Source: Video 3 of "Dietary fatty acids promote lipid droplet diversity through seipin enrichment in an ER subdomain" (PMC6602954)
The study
The authors use C. elegans and cultured mammalian cells to ask where SEIP-1, the worm version of the endoplasmic reticulum (ER) membrane protein seipin, is located, what controls this, and how it relates to the size of lipid droplets, the organelles that store fat.

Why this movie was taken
Earlier work in yeast linked seipin and the protein Pex30 to ER sites where lipid droplets and peroxisomes form, so the authors filmed both proteins together. Live COS7 cells stably express worm SEIP-1 fused to Venus (green) and Pex30 fused to mRuby (magenta; the colour assignment is inferred from the paper's other figures). The cells are given oleic acid, a fatty acid that promotes lipid droplet growth; the delay between adding it and the first frame is not stated. No separate lipid droplet dye is mentioned. Single panel, spinning disk confocal, 120 frames about 30 s apart; the printed clock runs from 0:00:00 to 0:59:30. Scale bar 2 µm.

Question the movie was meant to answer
How are SEIP-1 and Pex30 distributed in the cell during oleic acid loading, and how do their distributions change relative to each other over time?

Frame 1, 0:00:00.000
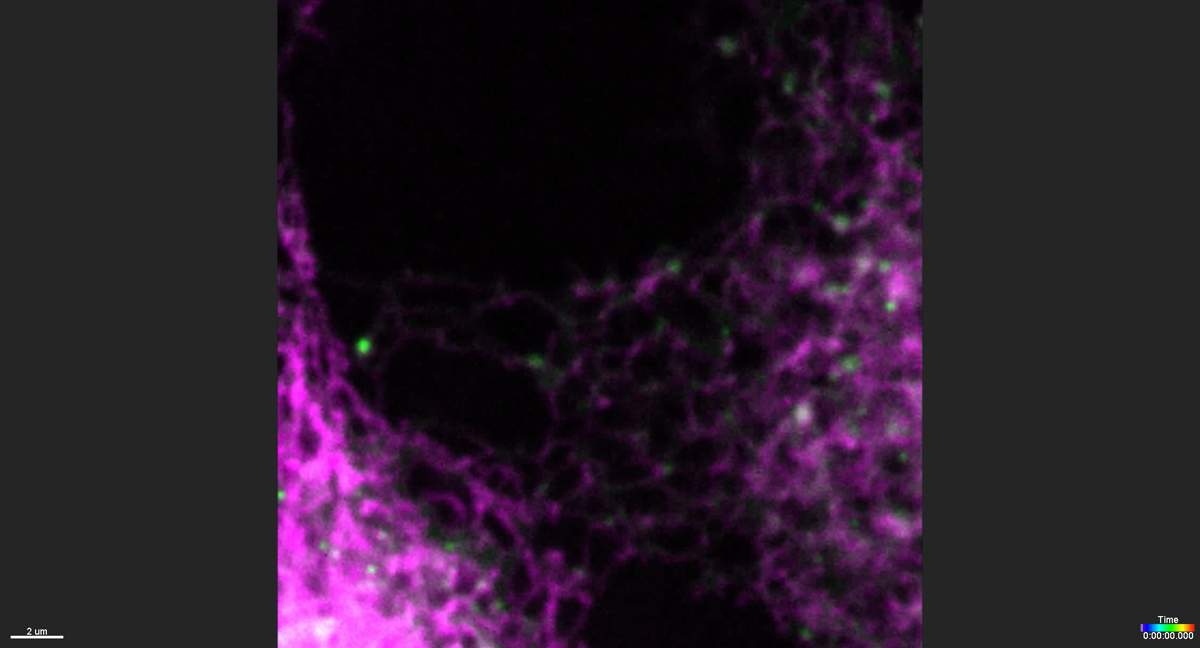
The ER of these COS7 cells forms a continuous membrane network, with thin tubules joined at three-way junctions toward the thin periphery and denser membrane deeper in the cell. Both tagged proteins live in this membrane. In other work, seipin assembles into ring-shaped oligomers that move along the ER and settle at contacts with nascent lipid droplets, where they help triglyceride collect and the droplet grow. Pex30 has a reticulon-like domain that favours curved tubules, and in yeast it marks ER sites where droplets and peroxisomes form. Oleic acid is made into triglyceride, so the load tests whether the two proteins gather at the same sites.

For now, they are distributed differently. Pex30 is spread along the tubules, outlining the polygonal mesh, with only a few brighter patches. It is much stronger in the dense region at the lower left, probably a second cell with higher expression or simply thicker ER. SEIP-1 is weak along the network and concentrated in scattered puncta, many on or beside tubules; the brightest sits just off the edge of the dense ER. A few puncta in dense areas overlap strong Pex30 signal, which crowding alone could produce. Without a droplet dye, no punctum can yet be called a droplet site.

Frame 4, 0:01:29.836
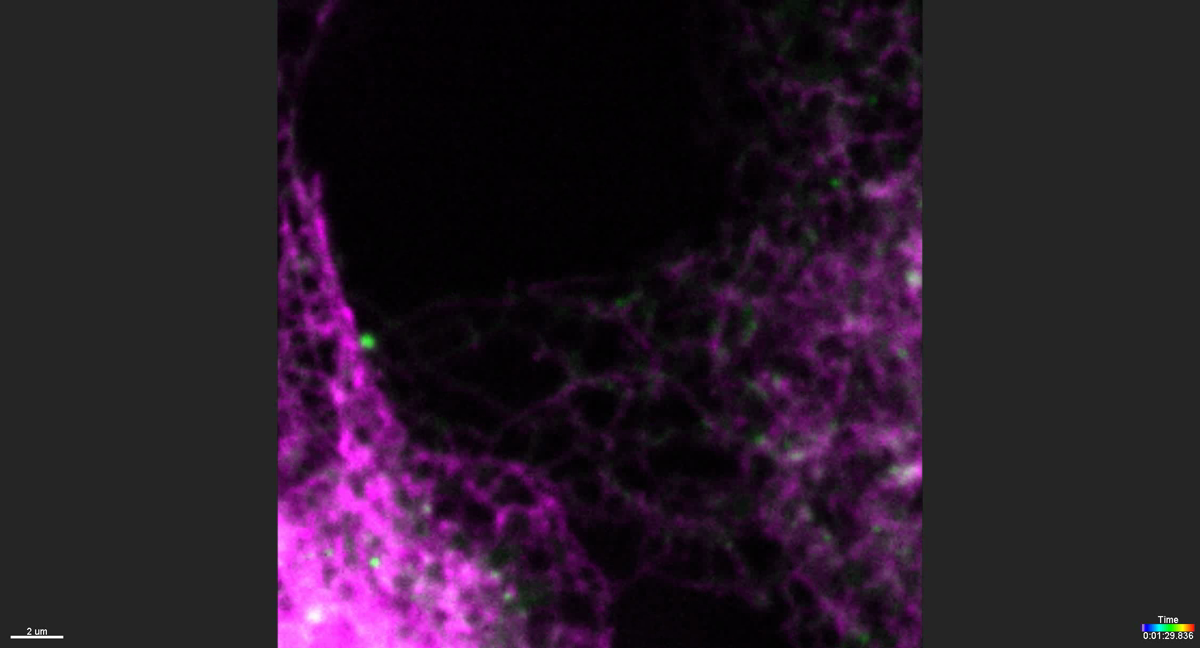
The ER is remodelling quickly while its brightest SEIP-1 focus stays put. The thin tubules between the two dense regions are rebuilt from one frame to the next: the large open mesh near this focus is now crossed by new tubules, and polygons elsewhere have changed shape. In other mammalian cells, motor-driven tubule extension, sliding junctions and membrane fusion remodel ER this way, so the turnover need not be a response to oleic acid.

The bright SEIP-1 punctum persists throughout, jostling by about half a micrometre per step and ending within about 0.2 µm of its start. The strongly Pex30-labelled ER edge, by contrast, moves toward it and touches it by the end. Much of this approach is a shift of roughly 0.9 µm that ER across the field appears to share and the focus does not follow, so the contact need not mean recruitment, and Pex30 does not form a matching focus there. Seipin held at a droplet would behave this way, but so would an immobile aggregate. The weaker SEIP-1 puncta change too much over 30 s to follow individually, and Pex30 remains spread along the tubules.

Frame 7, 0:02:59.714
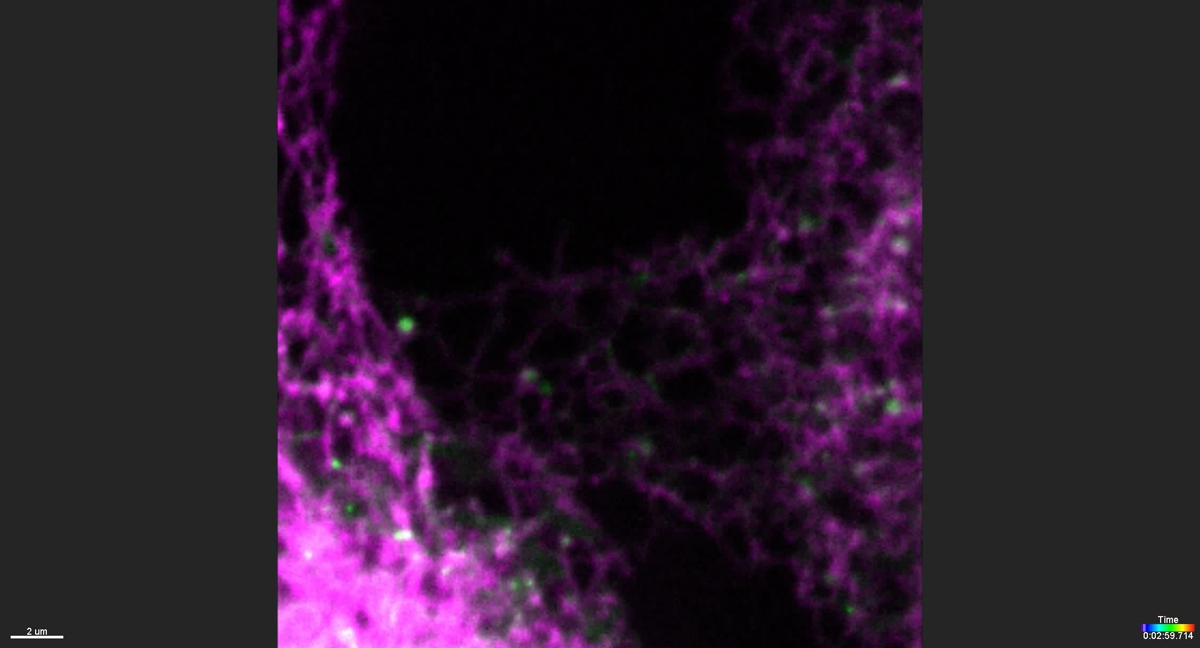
The brightest SEIP-1 focus is no longer stationary, but much of its movement is shared with the whole ER. It moves about 1.6 µm, mostly in the last 30 s, and in that step both dense ER regions shift about 1 µm in nearly the same direction, so movement of the cell or stage is the likely cause. About 0.7 µm over the interval remains, directed away from the Pex30-rich margin. The focus may be loosely tethered to this membrane or sit on a dim tubule; an aggregate that travels with the ER is not excluded.

This focus also appears to gain some Pex30 signal, though SEIP-1 still dominates. Other puncta in the dense ER and the tubule mesh now carry both labels, while some nearby ones remain mainly SEIP-1. That fits partial sharing of ER sites, but the changing membrane overlap could contribute, and sustained recruitment is not yet shown.

Meanwhile, the Pex30-labelled arch bordering the lower dense ER breaks up into a finer mesh, showing that the tubules keep remodelling around these foci.

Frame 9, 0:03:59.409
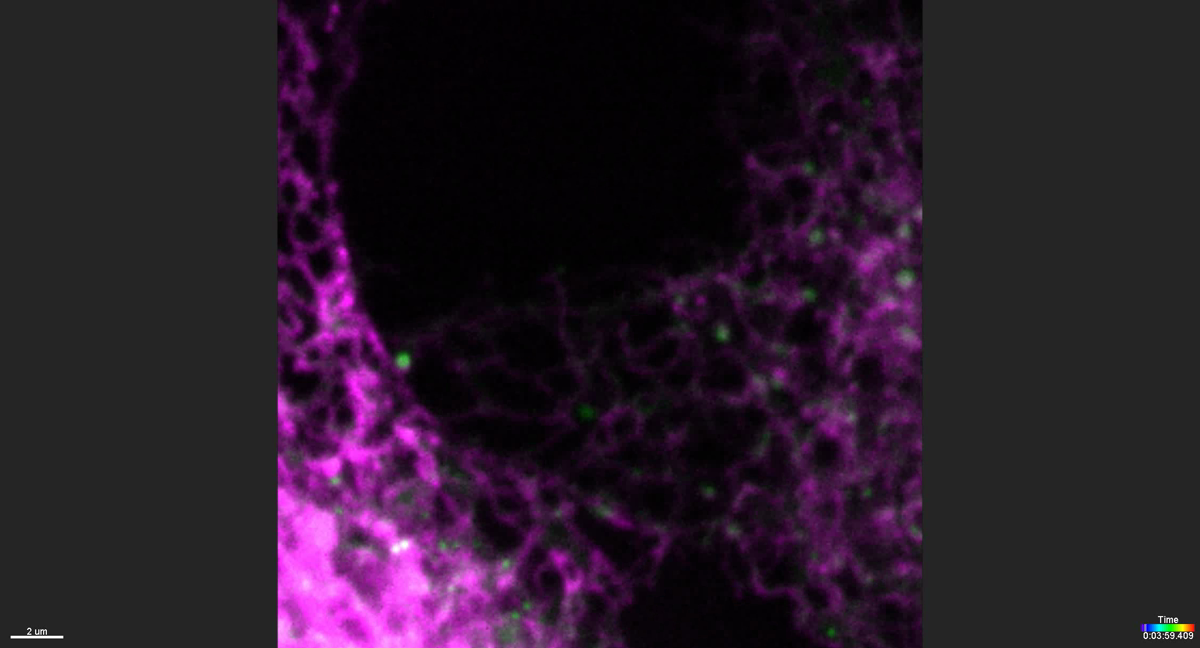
SEIP-1 remains concentrated at one long-lived site while the ER around it is rebuilt. Its brightest focus moves about 1.4 µm along the Pex30-rich margin, toward the dense ER, all in the first 30 s, then stops against that edge. ER across the field shifts about 0.9 µm the same way in that step, so movement of the cell or stage accounts for roughly two-thirds of it, and only about half a micrometre is the focus's own.

The focus now shows little Pex30 again, so its earlier apparent gain was not sustained recruitment. A close pair of foci in the dense ER does keep both labels, although very strong Pex30 signal there makes true enrichment hard to judge. Out in the thin mesh, some SEIP-1 puncta lack a matching Pex30 spot.

Near the lower dense ER, crowded membrane opens into clearer polygons with long tubules. Pex30 follows this remodelling, consistent with residence throughout curved tubules, while SEIP-1 sites seem to form largely independently of Pex30 enrichment so far.

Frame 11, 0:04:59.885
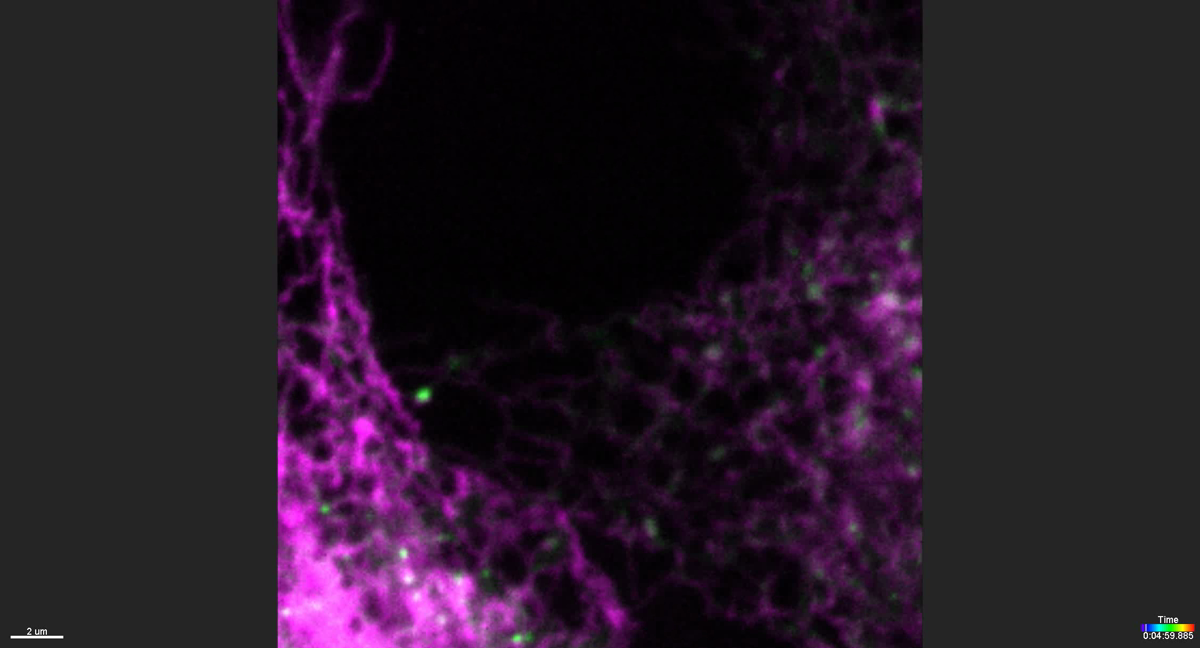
Pex30 goes where new tubules go, while SEIP-1 stays in discrete foci. Along the upper margin of the Pex30-rich ER, closed polygons give way to longer tubules. One tubule projects outward at first, and by the end a hooked tubule occupies the adjacent clear space. These tubules carry strong Pex30 but no obvious SEIP-1 puncta, so Pex30 probably enters as ordinary curved membrane extends, without a droplet site being needed.

The brightest SEIP-1 focus travels about 1.5 µm along this margin in two similar steps, ending slightly separated from the strongly labelled edge and without matching Pex30. ER across the field makes the first step with it, so that one is probably movement of the cell or stage. In the second step the ER shifts only about 0.3 µm, leaving about half a micrometre that belongs to the focus. Transport on a dim tubule or with a small droplet would fit that remainder; neither is resolved.

Two labels still overlap at some dense-ER foci, but one now looks more SEIP-1-rich, so their balance is not fixed.

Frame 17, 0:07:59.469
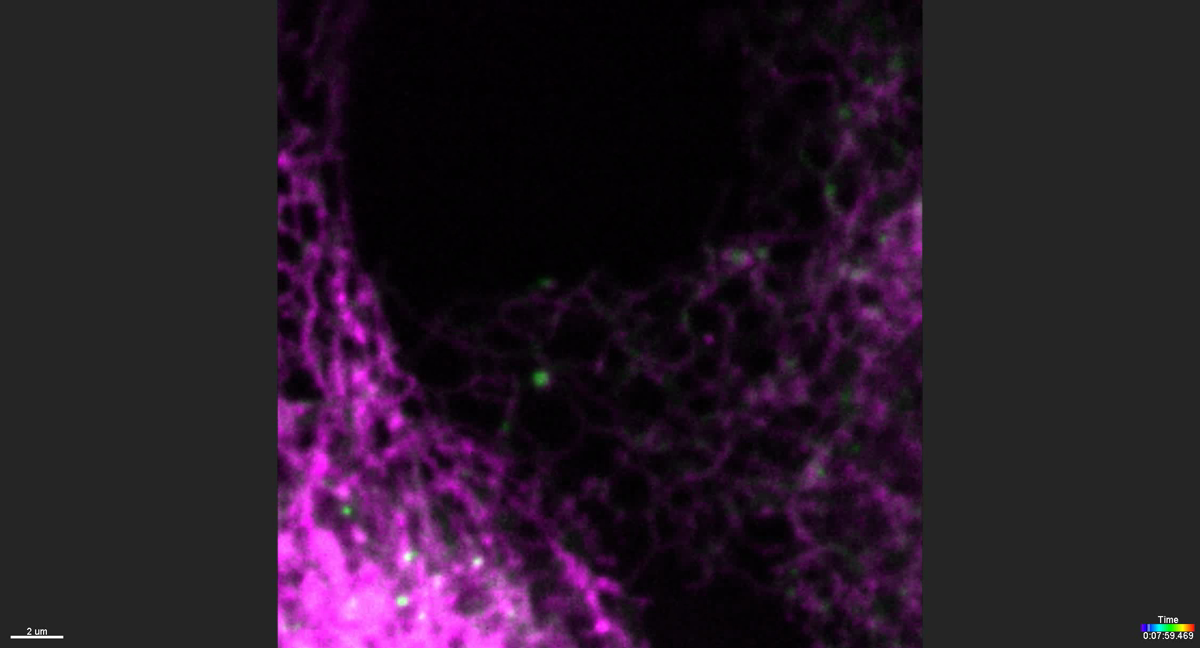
The brightest SEIP-1 focus now appears to travel with the thin ER mesh rather than the Pex30-rich margin. It sits where fine tubules converge at the tip of that mesh, then apparently jumps about 3.5 µm inward within 30 s. It stays there for the next two minutes, beside a tubule bordering an open polygon. This is the same focus only by inference, since the jump itself falls between frames. Tubule retraction or motor-driven transport followed by anchoring could explain it; my earlier suggestion of tethering to the Pex30-rich margin now looks less likely.

Pex30 appears beside the focus before the jump and overlaps it strongly afterward, then fades until SEIP-1 dominates again. The association is therefore transient, although movement between colour exposures could distort the overlap.

A weaker SEIP-1 focus sits at the tip of a thin Pex30-labelled tubule at the mesh border, so SEIP-1 can also occupy growing or retracting ends. In the dense ER, one focus stays SEIP-1-rich while others keep both labels, so sharing still differs from site to site.

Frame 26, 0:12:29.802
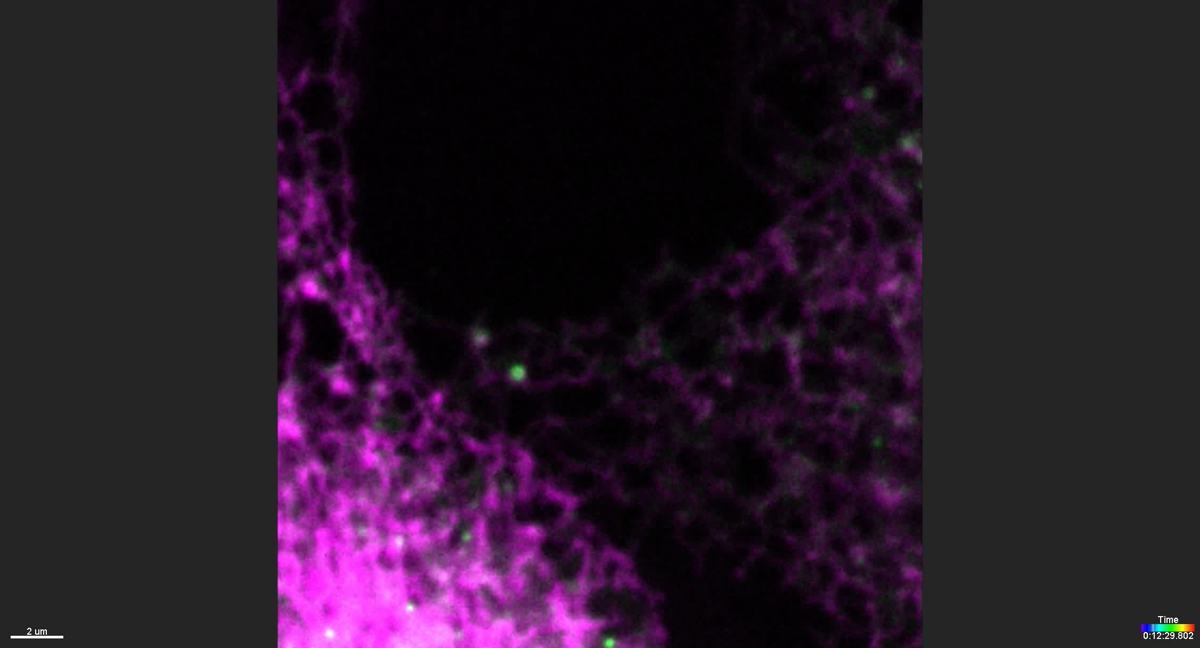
The brightest SEIP-1 focus now behaves as a loosely anchored site: over 4.5 min it wanders back and forth within about 2 µm, once stepping 1.4 µm in 30 s, and ends only about 1 µm from where it began, while the thin tubules around it are rebuilt and the open polygon beside it is lost. The earlier inward jump was therefore followed by confinement, as expected if seipin is held at an ER junction or a small droplet, though a tethered aggregate would look similar. It stays SEIP-1-rich, with a faint Pex30 signal.

A weaker focus is repeatedly seen near the outer edge of this mesh. It looks mainly SEIP-1 midway but carries clear Pex30 by the end. If it is one structure, which its changing position leaves uncertain, its label balance has shifted toward Pex30.

In the Pex30-rich ER, long, roughly parallel tubules give way to a finer mesh. SEIP-1-rich and double-labelled foci still coexist there, so neighbouring sites continue to differ.

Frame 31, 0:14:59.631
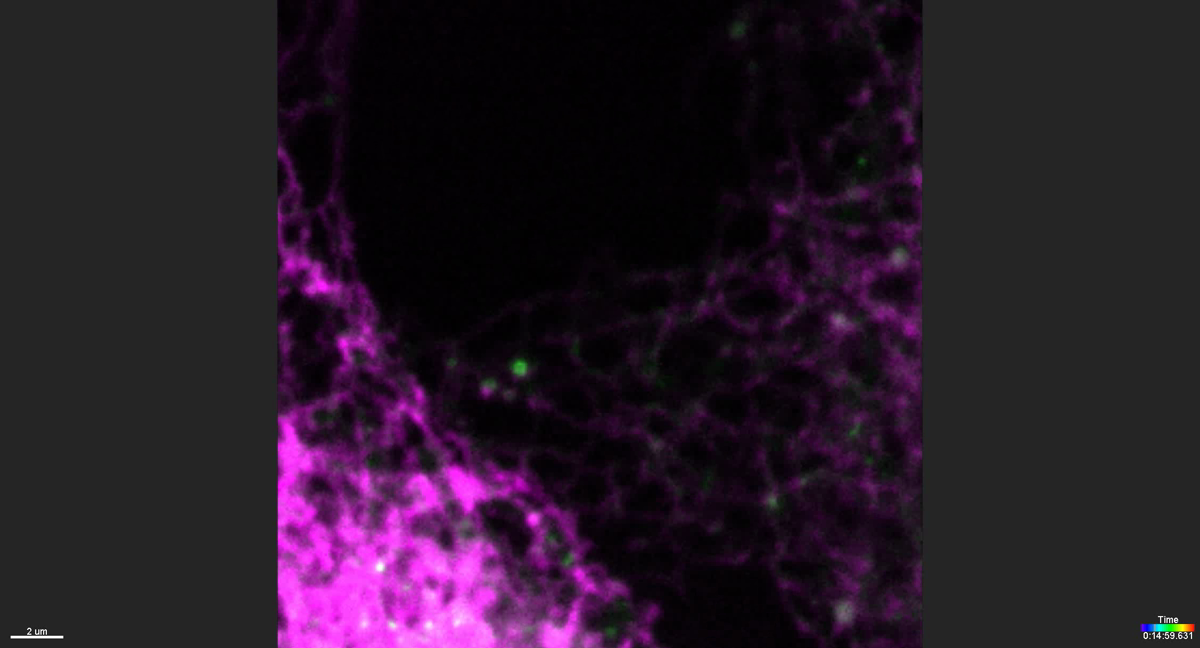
Two kinds of SEIP-1 site now sit side by side: one stable and with little Pex30, the other mobile and carrying both proteins. The brightest focus stays within about a micrometre and remains SEIP-1-rich, supporting anchoring. Its weaker companion approaches to within 1 µm, is about 3 µm away 30 s later, then returns. By the end two weak spots lie there, one richer in SEIP-1, the other in Pex30. The double-labelled site may have split, or a second may have arrived; movement between colour exposures could also unmix the labels.

In the less strongly labelled ER, several rounded foci carry both proteins and can be matched over the last 30 s. Crowding explains these less readily than those in the dense ER, so my earlier view that SEIP-1 sites are largely independent of Pex30 was too broad. They may be shared droplet-forming sites, but nothing here marks fat.

The Pex30-rich margin briefly aligns into a long, smooth tubule, then becomes irregular mesh within 30 s, while the anchored SEIP-1 focus persists.

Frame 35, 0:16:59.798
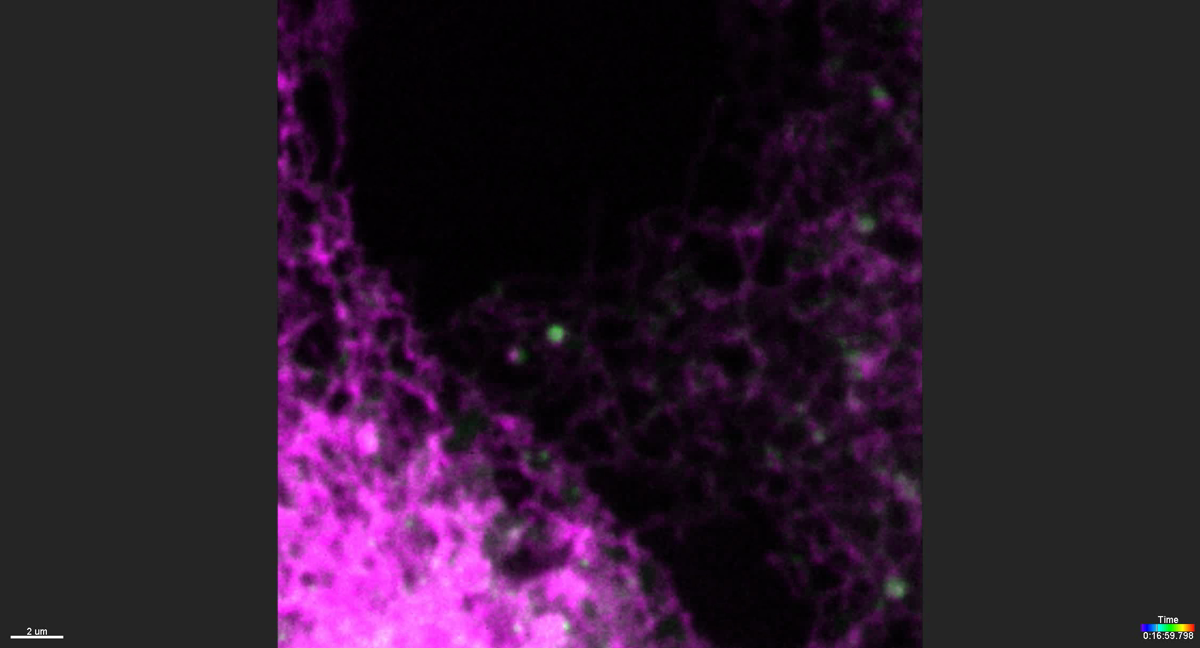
The brightest SEIP-1 site now looks like a small shell: early on, SEIP-1 encircles a darker centre, as expected if ER rich in seipin wraps a small lipid droplet. That makes a solid aggregate less likely, but the core carries no fat marker, and the ring, about 0.6 µm across, is close to the resolution limit and soon looks filled. As it fills, the focus turns paler for about a minute, then returns to its former balance by the end, so any gain of Pex30 is brief.

The site is not fixed in place. It moves about 2 µm overall. Roughly 1.5 µm of this, along the margin, is shared by ER across the field and is probably cell or stage movement; a single early step of just over 1 µm deeper into the thin mesh is its own.

The companion retreats to about 3 µm, then returns, keeping both labels. Its SEIP-1 signal lies on the leading side as it moves away and again as it returns, so the apparent split I raised earlier was more likely movement between colour exposures.

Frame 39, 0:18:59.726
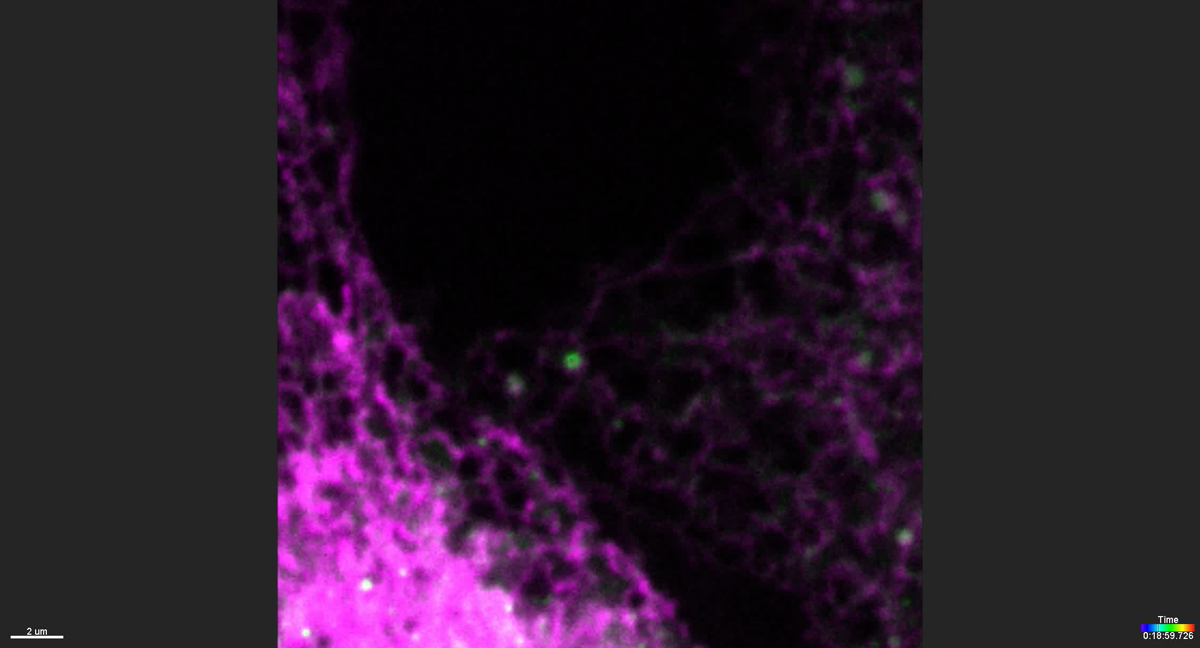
The brightest SEIP-1 site again looks like a shell: over the last minute or so SEIP-1 surrounds a small dark centre, and its Pex30 share falls below what it was when the site first looked like a ring. A returning ring favours one SEIP-1-coated structure, plausibly a small lipid droplet, although its core is still unmarked. It ends about 1.2 µm from its start, beside converging thin tubules; about 1.1 µm of shift is shared by ER across the field, and the shell's own net displacement is only about 0.6 µm.

Its companion moves back and forth about 2 to 3 µm away. SEIP-1 twice forms a tail behind the Pex30 spot as it retreats, then both labels merge. Because SEIP-1 led the earlier retreat, a simple exposure delay explains the offset less well; neighbouring domains on one tubule are possible.

In the Pex30-rich ER, several compact SEIP-1 puncta become conspicuous within strong Pex30. They may be assembling or entering focus. A long tubule forms along this margin, then gives way to mesh within 30 s.

